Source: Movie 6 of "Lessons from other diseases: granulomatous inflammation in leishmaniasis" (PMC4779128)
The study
A review of granulomas in leishmaniasis, illustrated with intravital 2-photon imaging of the liver in live mice infected with the parasite Leishmania donovani.

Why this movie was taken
It shows the liver 6 days after intravenous injection of amastigotes expressing tdTomato (red). The mice are (mT/mG × LysMcre) F1: Kupffer cells, the resident liver macrophages, are green, and the liver sinusoids are red. Parasites and sinusoids are thus both in red; red overlapping green can look yellow or orange. The blue signal is not explained. Single panel, an extended-focus view of a time-lapse; the printed clock runs from 0 to about 18 min 36 s. No scale is given.

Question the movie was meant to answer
At this stage of infection, how are Kupffer cells and parasites arranged in the liver, and do the cells move or change shape during the recording?

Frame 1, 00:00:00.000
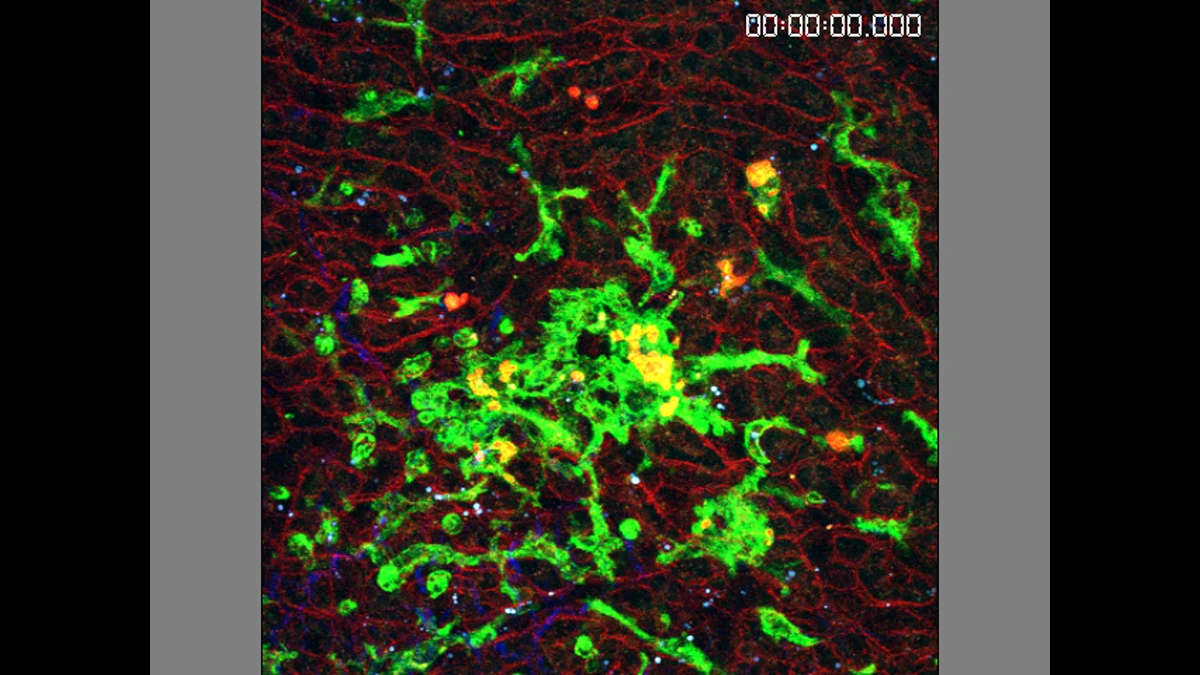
In this mouse liver, six days after *L. donovani* amastigotes were injected, Kupffer cells have gathered around parasites into what looks like an early granuloma. Kupffer cells normally live spread along the sinusoids, where they catch particles from slow-flowing blood. Amastigotes exploit this by surviving and dividing in their phagolysosomes. In other work, infected Kupffer cells attract neighbouring Kupffer cells, monocytes and T cells, building the granuloma that eventually controls the parasite.

Here LysMcre switches on membrane GFP in the macrophages, while tdTomato outlines the sinusoids. Away from the lesion, many Kupffer cells are still elongated and branched, apparently moulded to the vessels. In the central aggregate their membranes merge into a mesh with no clear cell borders, and parasite clusters overlap it, most densely along one flank. A smaller aggregate nearby holds fewer parasites. The overlap suggests internalised amastigotes, though a depth projection cannot prove it. A few parasite-like clumps with little GFP may sit in unrecombined or weakly labelled cells.

Small round GFP-positive cells beside the aggregate may be recruited monocytes or neutrophils, since LysM is also active in them. The unexplained fibrous signal could be collagen. The recording now tests whether this assembly is still moving or already settled.

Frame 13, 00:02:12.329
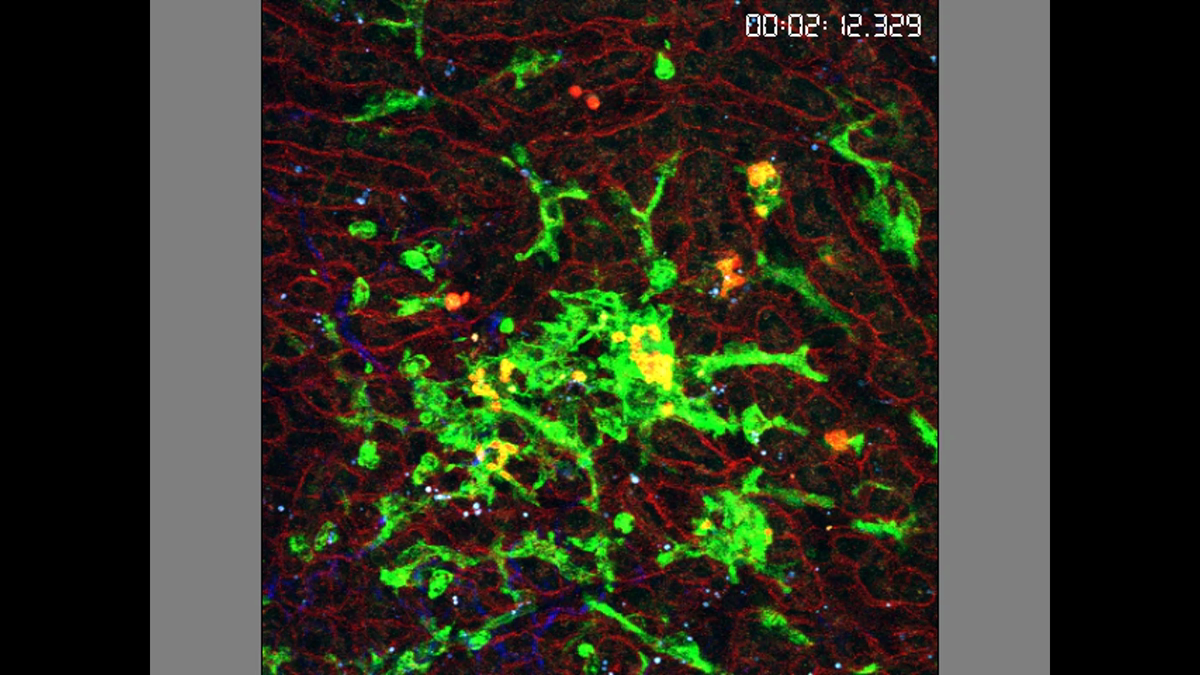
The lesion's framework is holding still while its small round cells move, so at day 6 the granuloma looks anchored but not closed to traffic. Sinusoid outlines and nearly all parasite clusters keep their positions, so tissue drift does not explain the movement. Amastigotes lack a working flagellum and travel only with their host cells, so this stability fits parasites held in sedentary Kupffer cells.

The Kupffer cells still change their contacts. The crescent-shaped cell between the aggregates touches the smaller one until about 26 s, then draws in that tip. By 1:46 a clear gap separates them, and the shortened cell lies against a process of the central aggregate instead, probably through actomyosin-driven retraction. In healthy liver, too, Kupffer cells combine a static body with mobile protrusions (PMC9525399). The gap in the central aggregate also narrows.

Round GFP-positive cells beside the aggregate change shape and position within tens of seconds. One appears among distant sinusoids by about 53 s, then stays nearby and becomes pear-shaped as it shifts slightly. It probably arrived by blood flow and began crawling, although entry from another depth is possible. This strengthens the earlier guess of monocytes or neutrophils, but does not identify them.

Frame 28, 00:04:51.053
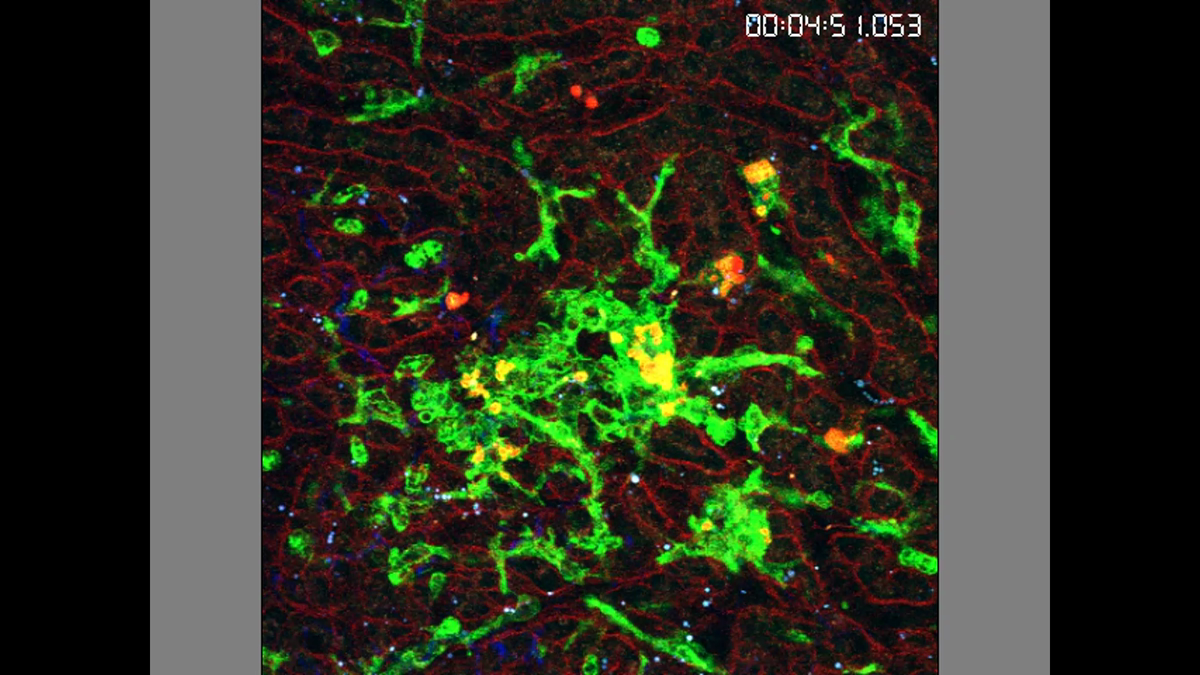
Small GFP-positive cells keep passing through the sinusoids, and one appears to join the granuloma's edge. The round cell between the two aggregates creeps toward the central one, covers most of the remaining distance after 3:31, reaches its downward-pointing process by about 3:58, and from 4:24 can no longer be told apart from it. It probably crawled there and adhered, perhaps guided by chemokines, though neither fusion nor phagocytosis can be inferred. That process again reaches the Kupffer cell network below, as it did at the start.

A second rounded body lies against the distant pear-shaped cell at 2:39, and both are gone by 3:05. Other round cells appear at single time points, but one seen at 4:24 is still in place at 4:51. This mixture fits fast passage in blood with occasional arrest, although a slight depth shift could also hide or reveal cells.

The central gap has reopened and is rounder, so the earlier narrowing was reversible remodelling rather than closure. One small parasite cluster on the lower flank becomes more fragmented as the membranes around it change, probably because its host cell reshaped or depth changed. The dense cluster on the opposite flank stays put, still consistent with sedentary hosts.

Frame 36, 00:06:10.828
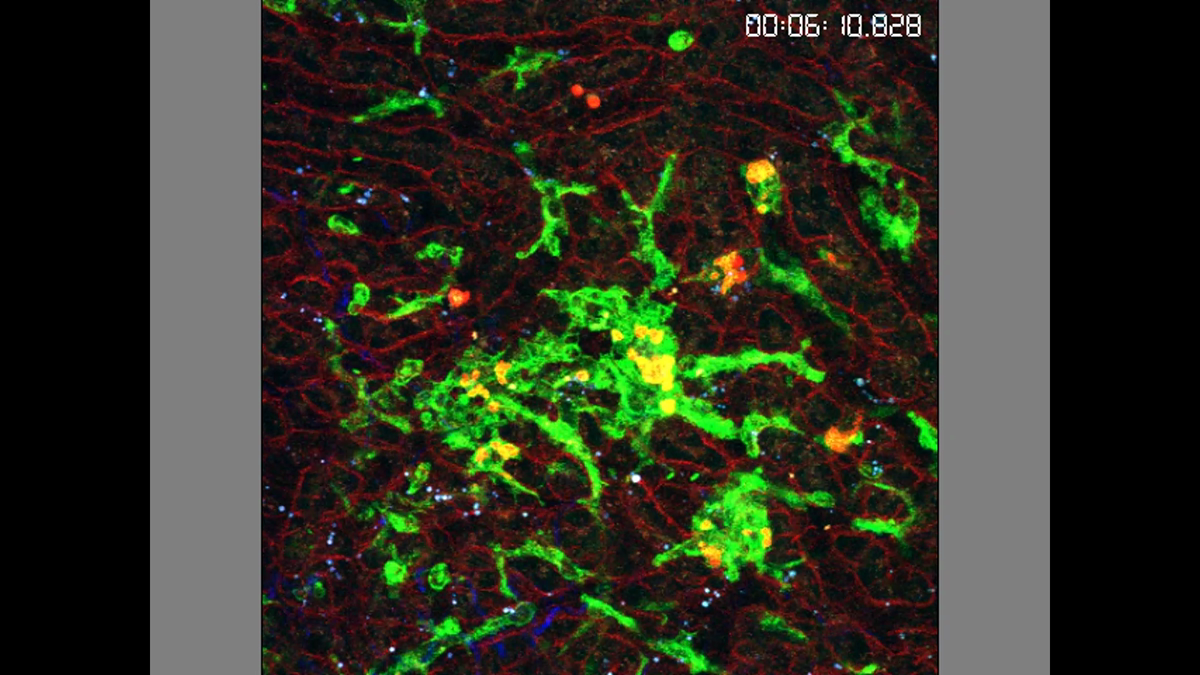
The granuloma core stays in place while cells around it start to travel. The round GFP-positive cell in the distant sinusoids, almost still at 4:51, moves the same way at each later time point, about one and a half cell diameters in 80 seconds and roughly along the local vessel direction. This fits crawling better than free flow, which would probably carry it away between scans.

A lobed cell above the aggregate, which had reshaped on the spot for nearly five minutes, now begins to migrate. It looks divided into two lobes at 5:44, and by 6:10 it is stretched out with its leading part more than a cell diameter ahead. This fits amoeboid movement, although two neighbouring cells could look similar.

The compact cell between the two aggregates reopens into a crescent and meets the extending process of the central aggregate, so its earlier shortening was reversible. The link from the central process to the Kupffer cells below is gone by 5:17. Several cells nearby change at once, so a small depth shift probably contributed, perhaps with retraction.

The lower-flank parasite cluster is compact again, so its fragmentation did not last. More parasite signal appears in the smaller aggregate only at 6:10, too fast for amastigote division; host-cell reshaping or depth change is likelier.

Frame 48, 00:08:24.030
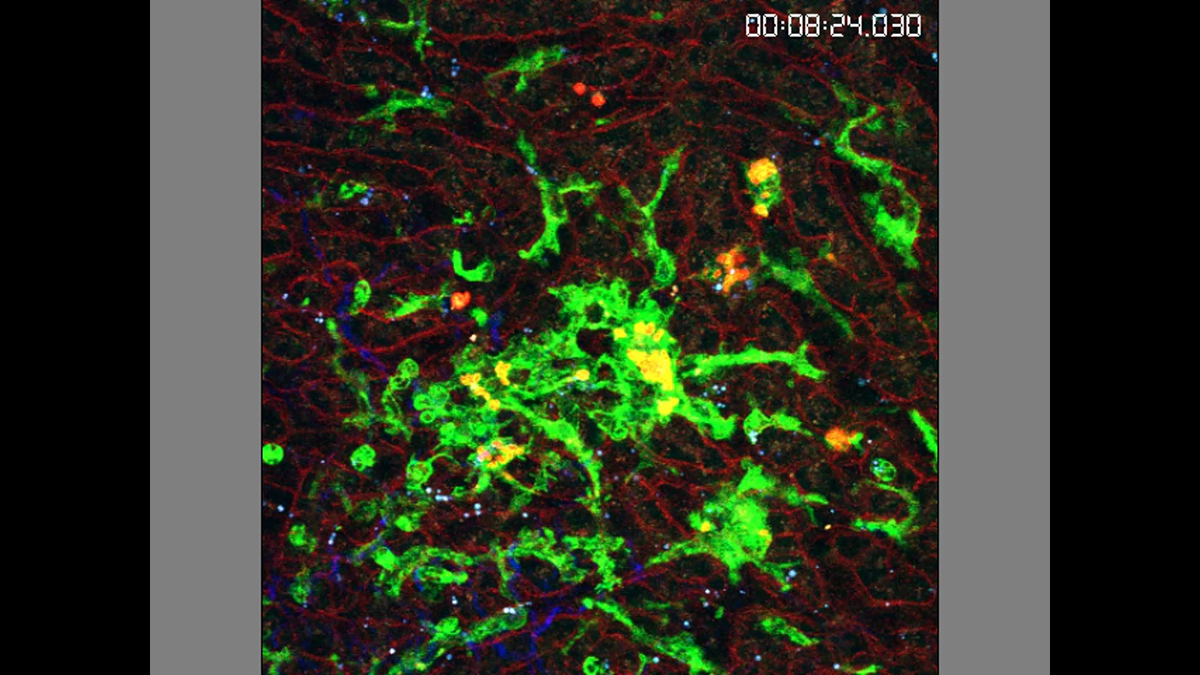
The granuloma core stays anchored while more GFP-positive cells come into view around it, mostly on its lower side. From about 7:04 the Kupffer cell network below the central aggregate broadens into a nearly continuous band, and rounded, ring-like cells become more numerous along the nearby sinusoids. A similar band was visible at the start and thinned at 5:17, and the fibrous signal now strengthens with it. Recruitment from blood could contribute, but this return points largely to a depth shift.

Two cells are easier to read as motile. The lobed cell above the aggregate travels on by about another cell diameter toward a small parasite clump, bending and compacting until it is a hook beside the clump at 8:24. This fits amoeboid crawling or probing, without showing uptake. The distant round cell keeps crawling but turns sharply after 6:37, leaving its earlier line. By 7:30 only a smaller part of it is visible, and by 7:57 it is gone, which suggests that it moved out of the imaged depth, although detachment into blood is possible.

Parasite signal in the smaller aggregate fades, returns and fades again, further evidence against division. The densest cluster keeps its place, consistent with sedentary hosts.

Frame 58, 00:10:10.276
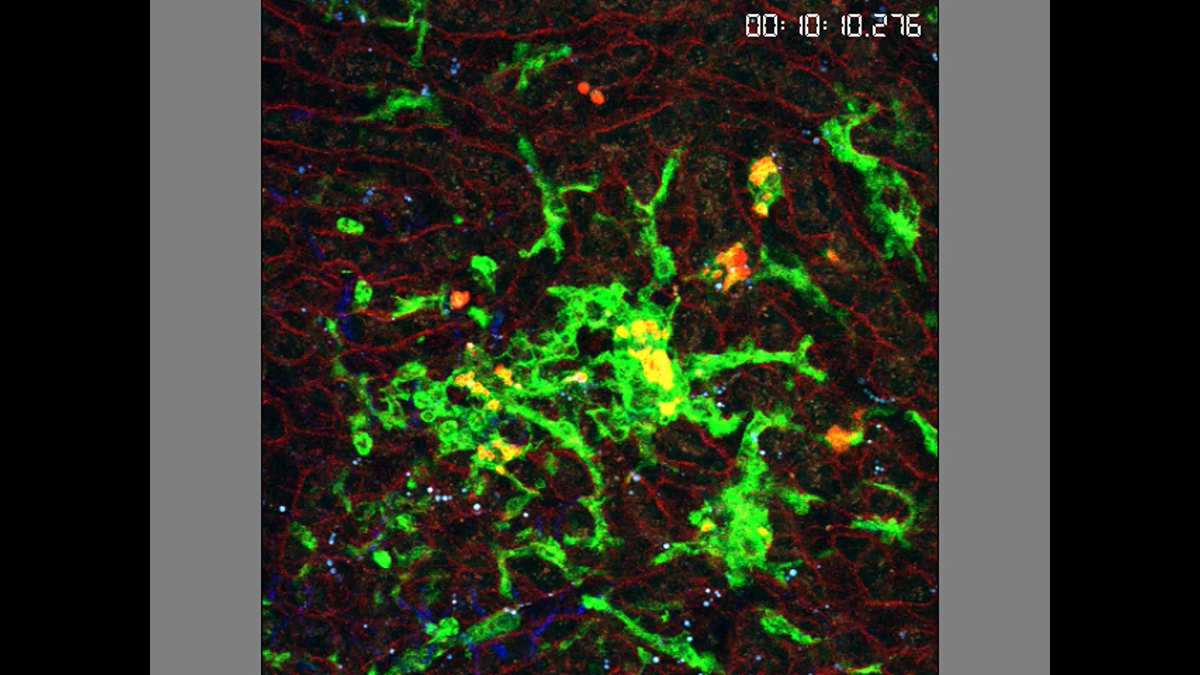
The crescent-shaped Kupffer cell between the aggregates reaches the smaller one. It bends that way by 9:17, the aggregate's tip meets it by 9:43, and by 10:10 they form one continuous column. The stepwise approach suggests active protrusion on both sides, probably actin-driven. It restores a contact present at the start, so these cells seem to touch and release rather than build a permanent link. A narrow gap still separates the crescent from the central aggregate's process, so the two aggregates are not yet joined; overlap in depth could also mimic contact.

The lobed cell above the central aggregate ends its journey. After crossing two to three of its own diameters in about five minutes, it rounds up by 9:17 and then stays beside the parasite clump, which remains outside it. This looks like migration followed by arrest, with no visible uptake. Another round GFP-positive cell appears in the distant sinusoids by 9:43 and is still there at 10:10, consistent with arrest or slow crawling after arrival in blood.

The lower Kupffer cell band thins and many ring-like cells disappear, supporting the earlier depth-shift explanation over lasting recruitment. The main parasite clusters keep their places, still consistent with anchored hosts.

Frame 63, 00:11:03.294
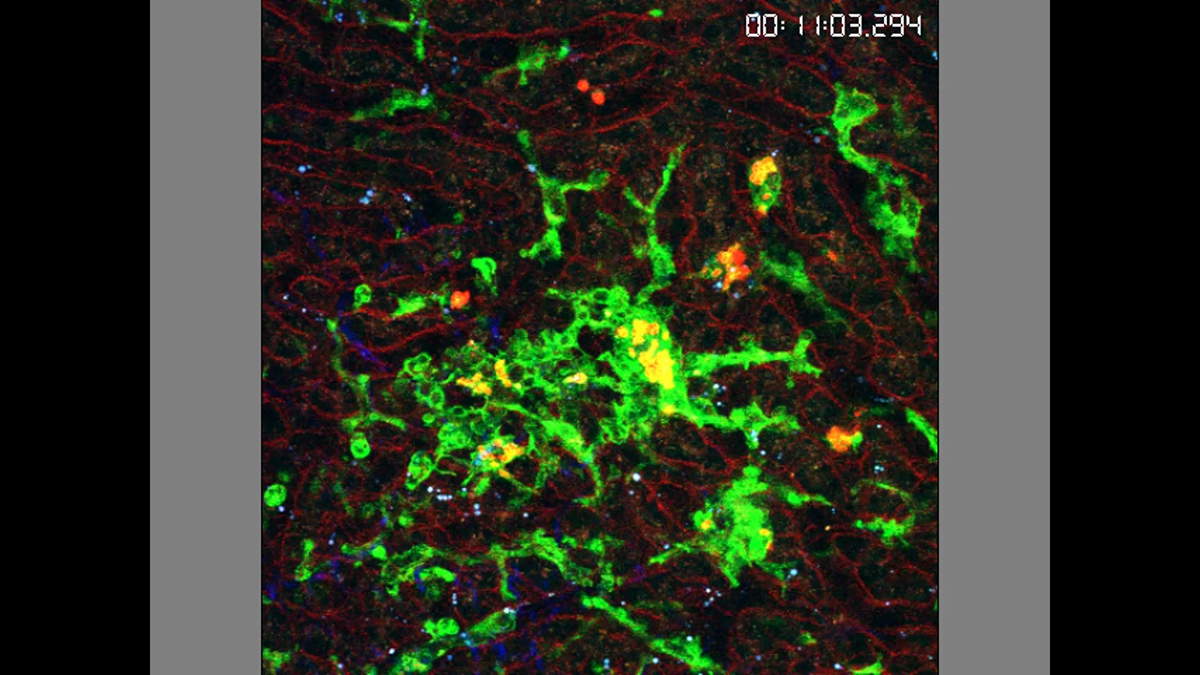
The two Kupffer cell aggregates are bridged only briefly. At 10:36 the linking cell lies against the central aggregate's process while its lower tip still touches the smaller aggregate. By 11:03 that lower contact has thinned to a gap, whereas the central one holds. The linking cell thus seems to exchange one partner for the other, probably by retracting its lower tip, although the smaller aggregate also draws back and overlap in depth could mimic touch. Mobile protrusions on a static body are typical of Kupffer cells in healthy liver as well (PMC9525399).

The process descending from the central aggregate shortens by 11:03, while the Kupffer cell band below spreads again and more ringed GFP-positive cells appear nearby. This second broadening favours recurrent depth shifts, which may also contribute to the shortening.

The round cell in the distant sinusoids is gone by 10:36, so any arrest was short. The cell above the aggregate becomes a hook again without moving on from the parasite clump and without visible uptake, so it may be probing. The main parasite clusters stay in place, still consistent with anchored hosts.

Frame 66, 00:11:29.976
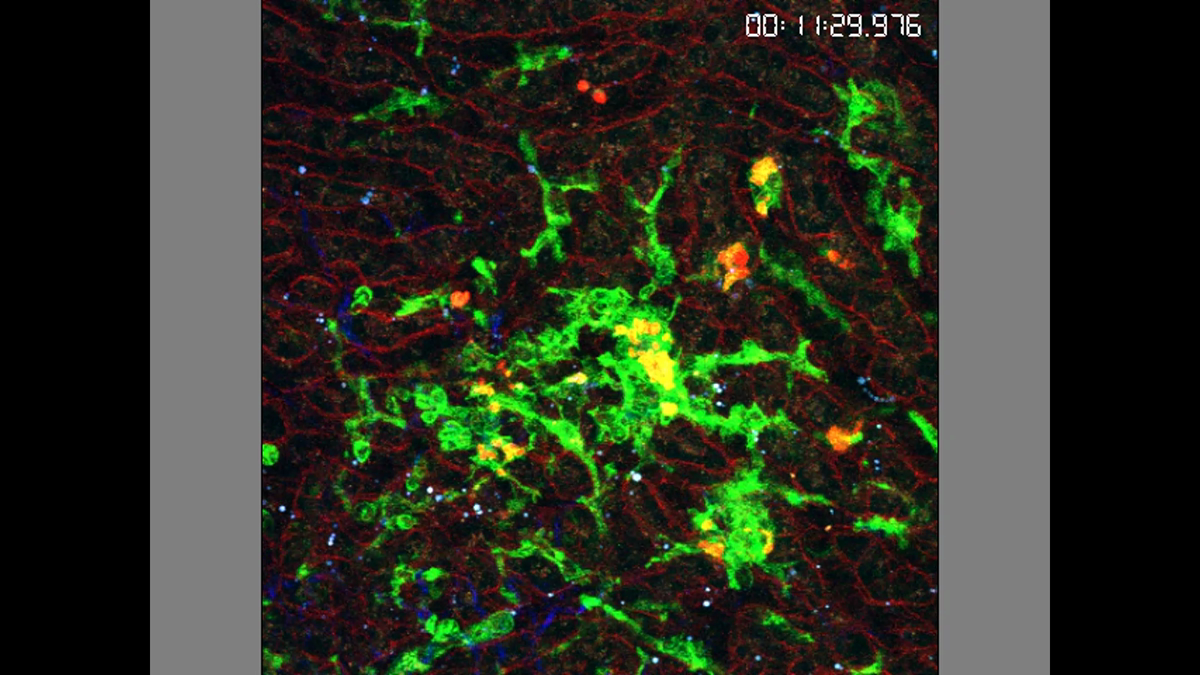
The granuloma's parasite-dense core stays anchored, while its opposite flank looks very different within one 27-second step. There the Kupffer cell mesh thins, ringed cells are lost or rearranged, and bar-like parasite clusters become smaller spots, some with little GFP overlap; their visible area falls by about a fifth. Parasite killing or escape is unlikely this fast. The lower Kupffer cell band also breaks up and parasite signal returns in the smaller aggregate, so a renewed depth shift is the likeliest main cause, with local host-cell reshaping possible.

The central aggregate's descending process is long again, which supports depth as a contributor to its earlier shortening. The linking cell keeps its contact with the central aggregate.

A round GFP-positive cell in the sinusoids beyond this flank is replaced by one about two cell diameters away. If it is the same cell, that is fast for leukocyte crawling, so it may have rolled or been briefly carried by blood; a second cell is equally possible. The cell above the aggregate keeps its bent, tailed shape and its place by the parasite clump, still without visible uptake.

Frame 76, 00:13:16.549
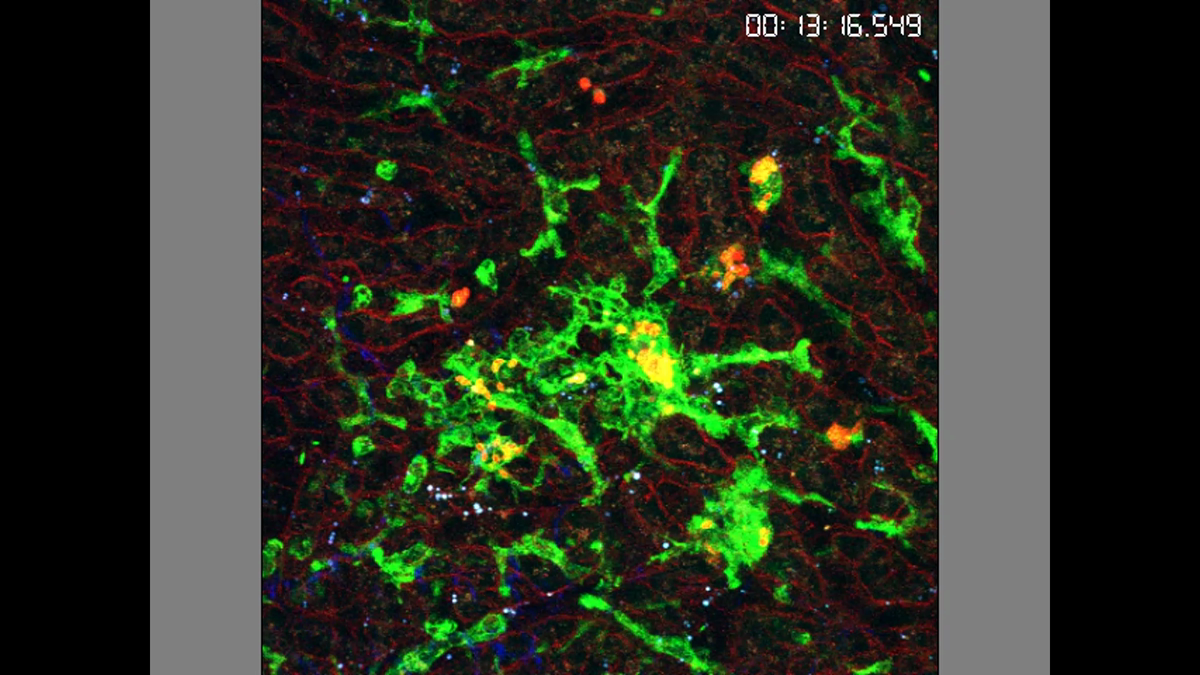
The granuloma's altered flank has reversed: by 11:56 its Kupffer cell mesh and bar-like parasite clusters overlap again. The sparse view at 11:29 therefore showed neither parasite loss nor escape. An oval cell seen nearby at 11:56 fades at 12:23 and is back in place by 12:49. This alternation fits repeated depth shifts, perhaps from breathing, around a cell that stays put.

The bridge between the two aggregates forms again. At 12:23 and 12:49 the linking cell, still against the central aggregate, sends a thin tip down to the smaller one, and by 13:16 that contact has weakened. A return to the same place suggests repeated touch and release, although changing depth may exaggerate it.

In the aggregate's upper part, round GFP-negative spaces that had been multiplying since about 11:03 form a clear honeycomb by 12:49 and become irregular by 13:16. Each outline could be a separate macrophage, or membrane around an unlabelled cell such as a lymphocyte.

A round GFP-positive cell appears in distant sinusoids at 12:23. By 12:49 one abuts the tip of an elongated Kupffer cell, and by 13:16 it is gone. If this is one cell, the jump is too fast for ordinary crawling, suggesting carriage by blood and brief contact. The densest parasite cluster remains anchored.

